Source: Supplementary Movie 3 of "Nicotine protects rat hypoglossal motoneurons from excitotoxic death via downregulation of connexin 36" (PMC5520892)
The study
The authors block glutamate uptake with the drug TBOA in brainstem slices from neonatal Wistar rats (postnatal days 1–6), as a model of excitotoxic stress, and test how nicotine or the gap junction blocker carbenoxolone affects the motoneurons.

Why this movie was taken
It is one of three calcium recordings, each with a different treatment: TBOA alone, nicotine + TBOA, and this one, carbenoxolone (200 µM) + TBOA (50 µM), as labelled in the frames. A 270 µm slice containing the hypoglossal nucleus was loaded with the calcium dye Fluo-3 AM (shown in grey, brighter when intracellular calcium rises) and filmed with a 40x objective, camera and 488 nm excitation, 150 ms exposure. Single panel. The paper describes continuous 10 min recordings with about 30 motoneurons measured per slice (cell bodies wider than 20 µm). No clock or scale bar is visible in the frames supplied; playback speed is not stated. The last frame is much darker than the first, possibly from video editing; the paper does not explain this.

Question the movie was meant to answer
Does intracellular calcium change in the motoneurons under this treatment, in which cells, how often, and how is the timing related between cells?

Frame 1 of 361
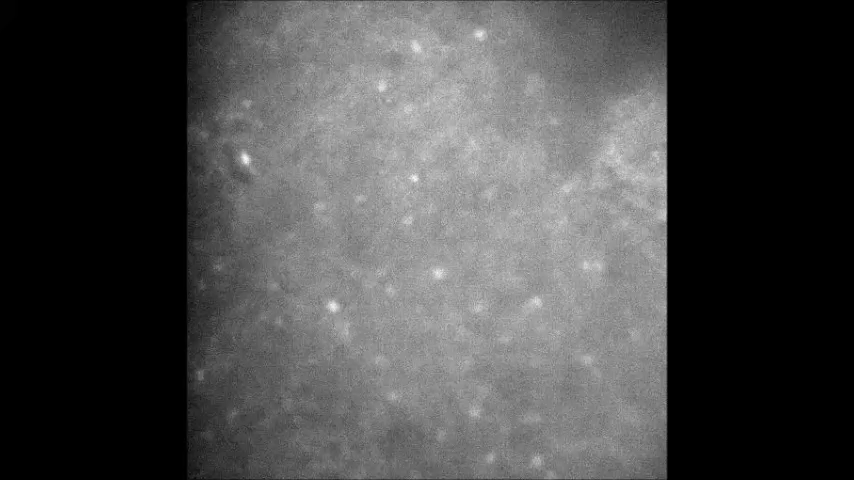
This slice holds part of the hypoglossal nucleus, whose motoneurons drive the tongue muscles. Premotor neurons excite them with glutamate, and transporters, mostly on astrocytes, normally clear it. No drug is named yet. TBOA will block that uptake, so glutamate should linger on its receptors and let calcium enter through NMDA receptors, some AMPA receptors and voltage-gated channels. Gap junctions couple some brainstem motoneurons and can help neighbours fire together, but blocking them in the neonatal rat increased short-timescale hypoglossal synchrony in one study [PMC3530231], so the effect on timing is not a foregone conclusion. Carbenoxolone also suppresses calcium entry through voltage-gated channels in other neurons [PMC3146487]. The test is whether cells still show calcium rises, and whether those rises align.

At this moment a couple of dozen cells stand out from the diffuse fluorescence of neuropil and out-of-focus cells. A few are much brighter, including an elongated one with a faint tapering extension, probably the base of a dendrite. Their scatter among dim neighbours gives no sign of a nucleus-wide calcium surge. The bright cells may be mid-transient, chronically calcium-loaded, damaged or simply well stained. Each spans only about 2% of the field, which looks small for a soma over 20 µm under a 40x lens, so many could be glia, small neurons or partly focused somata.

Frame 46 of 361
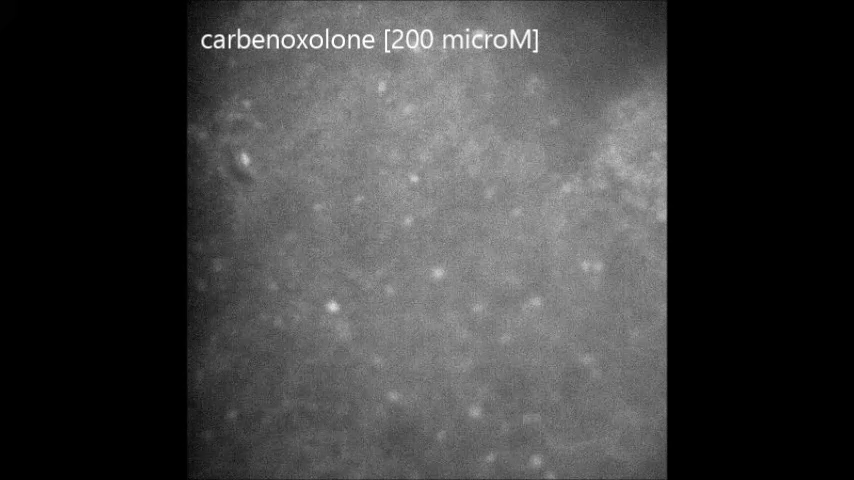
The slice is probably close to its resting state, since carbenoxolone is named only from frame 35 and TBOA not yet, but several cells already raise calcium. A cell between the centre and the brighter tissue patch roughly triples its contrast, peaking near frame 27. A bright cell toward the edge farthest from the patch peaks at frame 26, about 40% above its baseline, and a faint cell beyond the adjacent pair peaks at about frame 30, nearly doubling. A fourth, on the other side of the central cell, peaks weakly near frame 35. The first two fade more slowly than the faint one, and all have largely recovered by now.

These cells are far apart, so their near coincidence could reflect shared synaptic input, a diffuse modulator or chance. Spontaneous firing or synaptic drive could open calcium channels in this way, and glial transients would look similar. The three main rises start before the label, so they are not evidence of a carbenoxolone effect.

The persistently brightest cells stay bright, which favours heavy dye loading or chronically high calcium over a single transient. The whole tissue dims gradually from before the label, so bleaching or video editing is more likely than a drug-induced calcium fall.

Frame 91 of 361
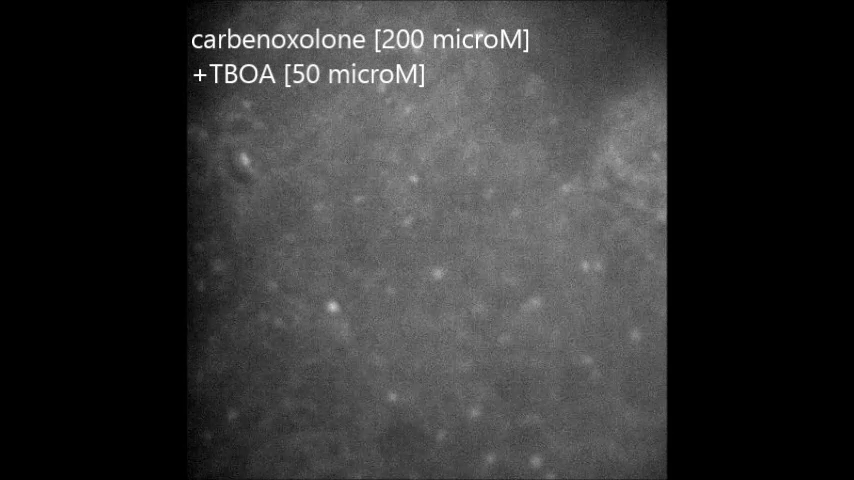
Two of the brighter cells now load calcium together. The brightest compact cell climbs from about frame 46 and peaks near frame 64, some 44% above its baseline. A second bright cell, about ten cell widths away, jumps from about frame 50 and peaks near frame 66, up by almost 80%. Both hold high contrast for tens of frames against a dimming background, then begin to decline. TBOA is named only at frame 68, when both are already at their peaks, so uptake block cannot have started these rises unless the drug arrived before its label. Shared premotor input, residual coupling or an early carbenoxolone effect could link them; so could chance.

After TBOA is named, the cell between the centre and the brighter patch, which fired before the drugs, starts climbing again. A faint cell beyond the adjacent pair switches on abruptly just before the current frame, roughly doubling its contrast. Glutamate-driven depolarization could explain both, but both cells were active before TBOA too.

Most other cells keep their pattern. A lag is plausible, since TBOA must diffuse into the slice and glutamate must accumulate, so the lack of a collective response cannot yet be credited to carbenoxolone.

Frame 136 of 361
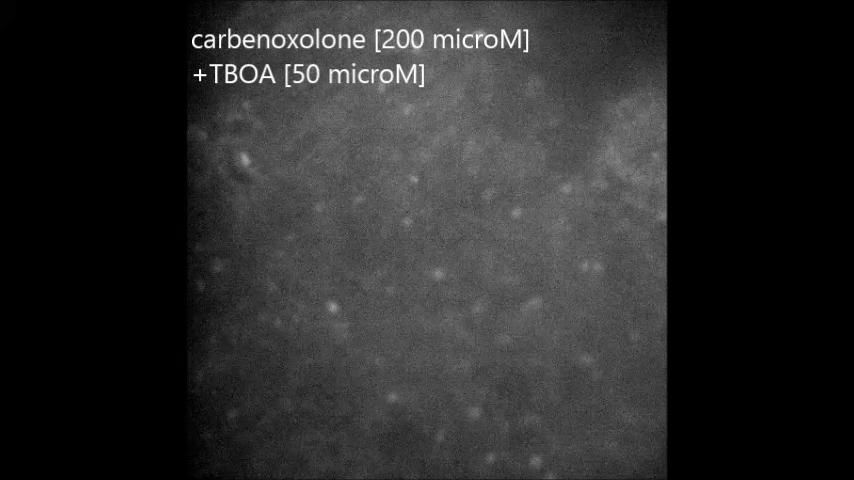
Calcium is cleared from the two bright cells that loaded together, while other cells take their turn. Both lose contrast much faster than the tissue dims and are back at their earlier level by about frames 100 and 113, so even these large loads were reversible. The faint cell beyond the adjacent pair holds a short plateau to about frame 105, then sinks into the neuropil. As it does, the elongated cell closer to the centre brightens by about half, peaking near frame 100, and recovers by frame 120. The cell between the centre and the brighter patch, already climbing, peaks around frame 123 and remains high now.

That slow rise and plateau suggest prolonged calcium entry or slow clearance rather than one brief discharge. Lingering glutamate could sustain it through NMDA receptors and voltage-gated channels, but the same cell had a shorter rise before TBOA, and a glial response remains possible. The adjacent pair shows no joint transient.

The faint and elongated cells overlap in time, but their peaks and decays differ and nothing sweeps between neighbours. Such staggered timing would fit weakened coupling under carbenoxolone, or weak and uneven glutamate build-up.

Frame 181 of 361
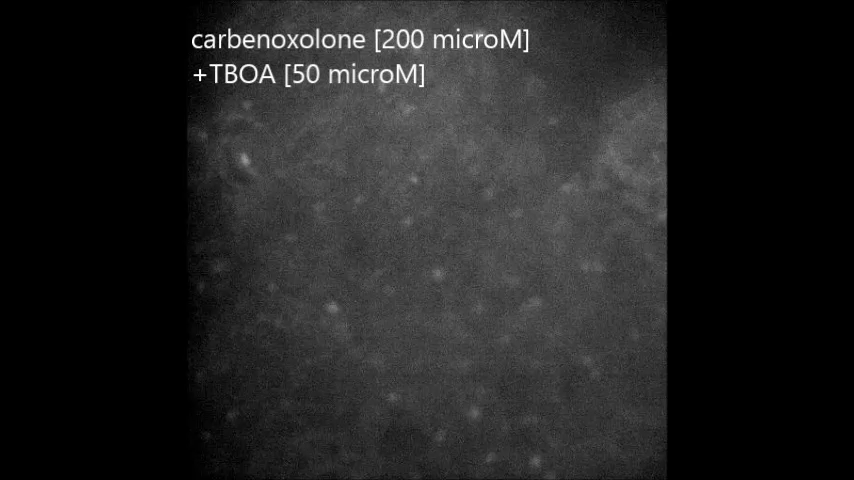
The cell that was holding raised calcium between the centre and the brighter tissue patch is now recovering. It fades to about half its peak contrast by frame 170, losing far more signal than the cells whose calcium is steady, so the general dimming cannot explain it. Calcium entry has probably slackened enough for membrane pumps, sodium-calcium exchange and uptake into stores or mitochondria to catch up. The slow rise and fall suit prolonged depolarization or a glial signal better than one brief discharge.

Other cells are active as it declines. One of the two bright cells that loaded together earlier has a second, smaller episode peaking near frame 140, this time without its former partner. The bright cell that fired at the start, toward the edge farthest from the patch, climbs around frame 160 and stays high. The faint cell beyond the adjacent pair brightens briefly near frame 171, another episode in the same cell. Recurrence suggests that these cells have intrinsic excitability, persistent local input or repeated store release.

The adjacent pair and the elongated cell only dim with the tissue. Activity remains scattered, with no surge recruiting the nucleus.

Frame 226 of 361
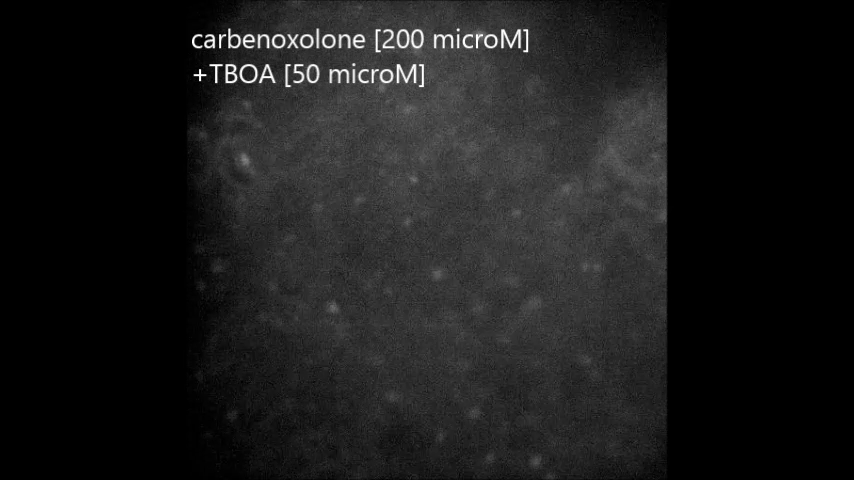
Three cells raise calcium within a few frames of one another, so the nucleus is less quiet than its dim picture suggests. A cell beside the elongated one near the centre peaks at about frame 195, a small cell between the brightest compact cell and the central cell more than doubles at about frame 198, and a third, well away from both, peaks more broadly near frame 201. The first two last only about 12–14 frames at half height. The rest of the population does not brighten with them, so a focus or lamp change is unlikely. Shared premotor input, local glutamate build-up or residual coupling could align them, but they are far apart and chance could too. Glial transients remain possible.

The bright cell that had been holding raised calcium toward the far edge gradually recovers by the end. The cell with the earlier long plateau does not finish its recovery: relative to the fading tissue it creeps back up to a modest level. Its calcium therefore seems to be driven or released again.

The adjacent pair and the elongated cell keep their contrast. Nothing visibly travels from cell to cell, and the three rises end on different schedules.

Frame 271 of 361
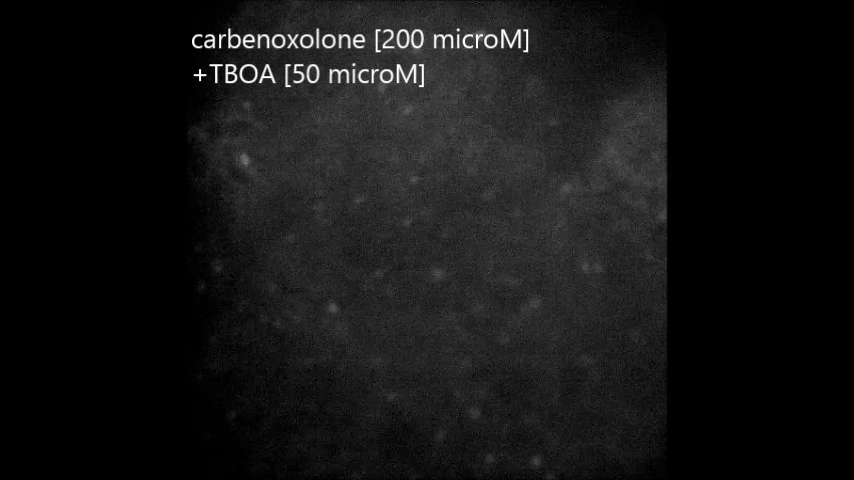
The nucleus again produces scattered calcium episodes under combined uptake and gap junction block. A cell beside the dark gap next to the brighter tissue patch rises by more than half, stays high from about frame 236 to 264, then returns close to its earlier contrast. Meanwhile the cell with the earlier long plateau loses its remaining elevation, showing that it can still clear calcium.

Late on, one member of the adjacent pair flashes, peaking near frame 268 about 40% above baseline, while its touching neighbour stays flat. If both are neurons, calcium can rise in one without a detectable response in the other, which is what weak coupling predicts, although neighbours need not have been coupled at all. At almost the same moment the small cell between the brightest compact cell and the central cell starts a second episode, and the elongated cell brightens modestly. These three are too far apart for a visible spreading wave; common input, a diffusing transmitter or chance could align them.

Glutamate receptors and voltage-gated channels could supply the calcium, as could store release in glia. The falling signal may now hide smaller responses.

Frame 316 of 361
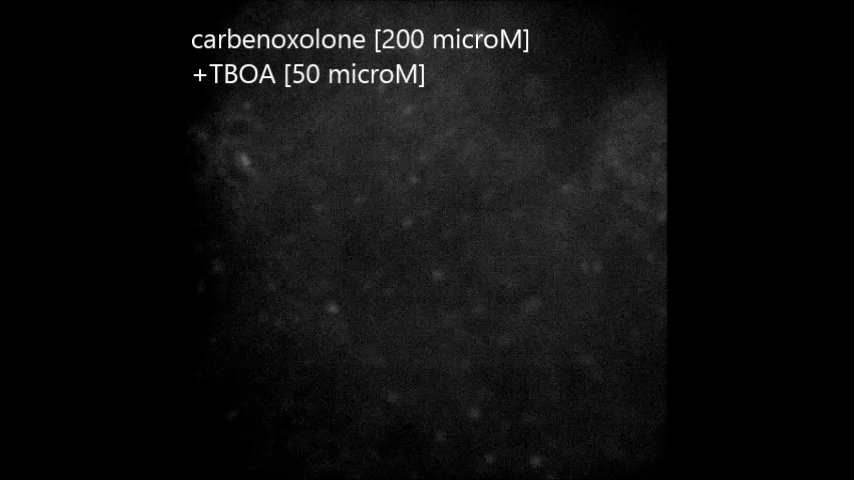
The nucleus is at its quietest here, although glutamate uptake and gap junctions should both still be blocked. The small cell near the central cell and the active member of the adjacent pair both return to their earlier contrast within about the first ten frames, so each had a brief, reversible calcium rise. The cell by the dark gap probably has a second, smaller episode around frame 300, about half as large as its previous one. It then returns to baseline. The cell with the earlier long plateau stays near its lowest level.

The persistently bright cells, including the elongated ones, keep their positions and much of their contrast while the neuropil darkens. No cell visibly swells, bursts or abruptly loses its dye, so there is no sign of acute membrane failure, though that does not show the cells are healthy. Quiet cells fit weak coupling, reduced excitation under carbenoxolone or simply a pause in sparse activity. The dimming makes small responses increasingly hard to detect.

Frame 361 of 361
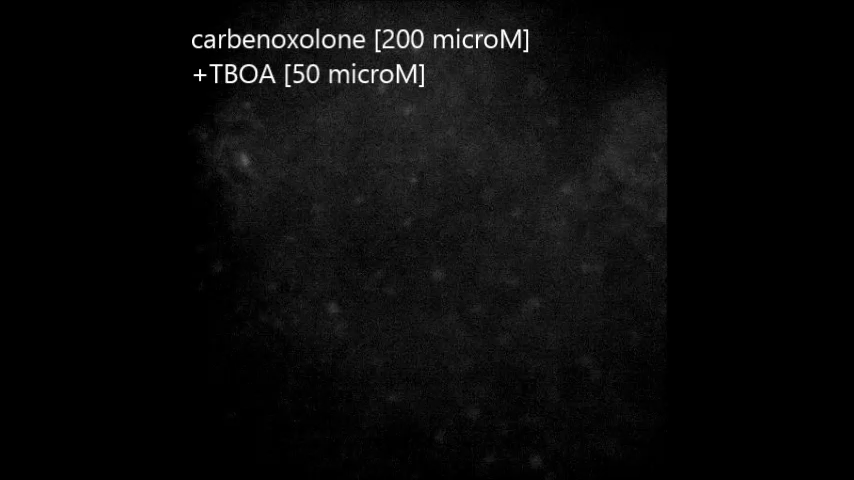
Several cells raise calcium late in the recording, so the nucleus can still respond after the quiet stretch. The cell bordering the dark gap rises again, peaking near frame 350 about 60% above baseline, and is almost recovered at the end. The small cell near the central cell brightens from about frame 340 and stays up, while the cell with the earlier long plateau climbs slowly and is still raised. The previously silent member of the adjacent pair flashes briefly near frame 353, without its neighbour. The dim signal makes these late sizes uncertain.

Their onsets fall close together, which shared synaptic input, local glutamate build-up or residual coupling could explain, but so could chance. They are separated and end differently, and no surge recruits the nucleus. The two touching cells have now each had an episode alone.

Over the whole movie, calcium episodes are sparse, recur in some cells and are mostly reversible. Loose clusters appear, but nothing like a shared rhythm. Weakened coupling under carbenoxolone fits, and reduced excitation fits too. Attributing the pattern to the drug needs repeated TBOA-only recordings and traces from identified motoneurons.

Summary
Hypoglossal motoneurons receive glutamate from premotor neurons, and astrocytic transporters normally clear it. TBOA should let it linger, driving calcium in through NMDA receptors and voltage-gated channels, while carbenoxolone should weaken gap junction coupling. Times are frame numbers, because no clock is visible.

Carbenoxolone is named from frame 35 and TBOA from frame 68. Three well-separated cells already had clear rises peaking at frames 26–30. Two bright cells then rose together, peaking at 64–66, with onset before the TBOA label, and recovered by about 100–113. After TBOA, a faint cell rose at 87–107, the elongated cell near the centre at 92–115, and one cell climbed to a long plateau around 123. Smaller episodes followed, loosely grouped near 195–201, 266–268 and 340–353, with a quiet stretch between the last two. Several cells stayed bright throughout. No surge recruited the nucleus and no cell visibly burst. The tissue dimmed steadily from before the drugs, and the other treatments' recordings also darken, so this is not evidence of falling calcium.

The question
The movie answers partly. Calcium changes in a minority of cells: about 16 of 53 traceable cells had at least one clear episode (25 in all), and 7 of them had more than one. Some were active before either drug label, so TBOA did not start the activity. Clusters occur, but near-coincidences were not clearly more frequent than expected by chance. I saw no regular oscillation or shared wave. The two touching cells each flashed without the other.

The paper's TBOA-only recording shows more cells with episodes after frame 100 (29 of 64, against 11 of 52 here), but it is also less noisy; at matched noise about 15 of 64 remain, close to this movie. Timing separates them better: episodes in the TBOA-only recording cluster beyond chance, which I could not show here. One slice per treatment cannot make that a drug effect. Weaker coupling fits, but so do reduced excitation and carbenoxolone's suppression of calcium entry [PMC3146487]; gap junction block has even increased short-timescale hypoglossal synchrony in neonatal rat [PMC3530231]. Dimming could hide small, late responses, and the cells look small for somata over 20 µm, so I cannot confirm which are motoneurons.

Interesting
First, two bright cells loaded calcium together before TBOA was named (peaks at 64–66). Shared input, residual coupling, an early carbenoxolone effect or chance could explain it. I am confident of the rises and their timing, not of a link. Testing: carbenoxolone-only recordings and paired patch recording of such cells.

Second, one cell rose before the drugs (peak 27), then climbed to a slow plateau (98–149 at half height), partly recovered and rose again. Prolonged depolarization with slow clearance, or glial store release, could produce this; a related AM dye is reported to stain glia preferentially and show slow, large transients [PMC11727817]. I am sure of the time course and unsure of the cell type. Testing: label motoneurons retrogradely and astrocytes with SR101, then block NMDA receptors or empty stores.

Third, the touching pair never flashed together: one member rose near frame 268 and the other near 353. Confidence is moderate for the events, lower for what they say about coupling, because the cells may never have been coupled. Testing: dye or electrical coupling between such pairs, before and after carbenoxolone.

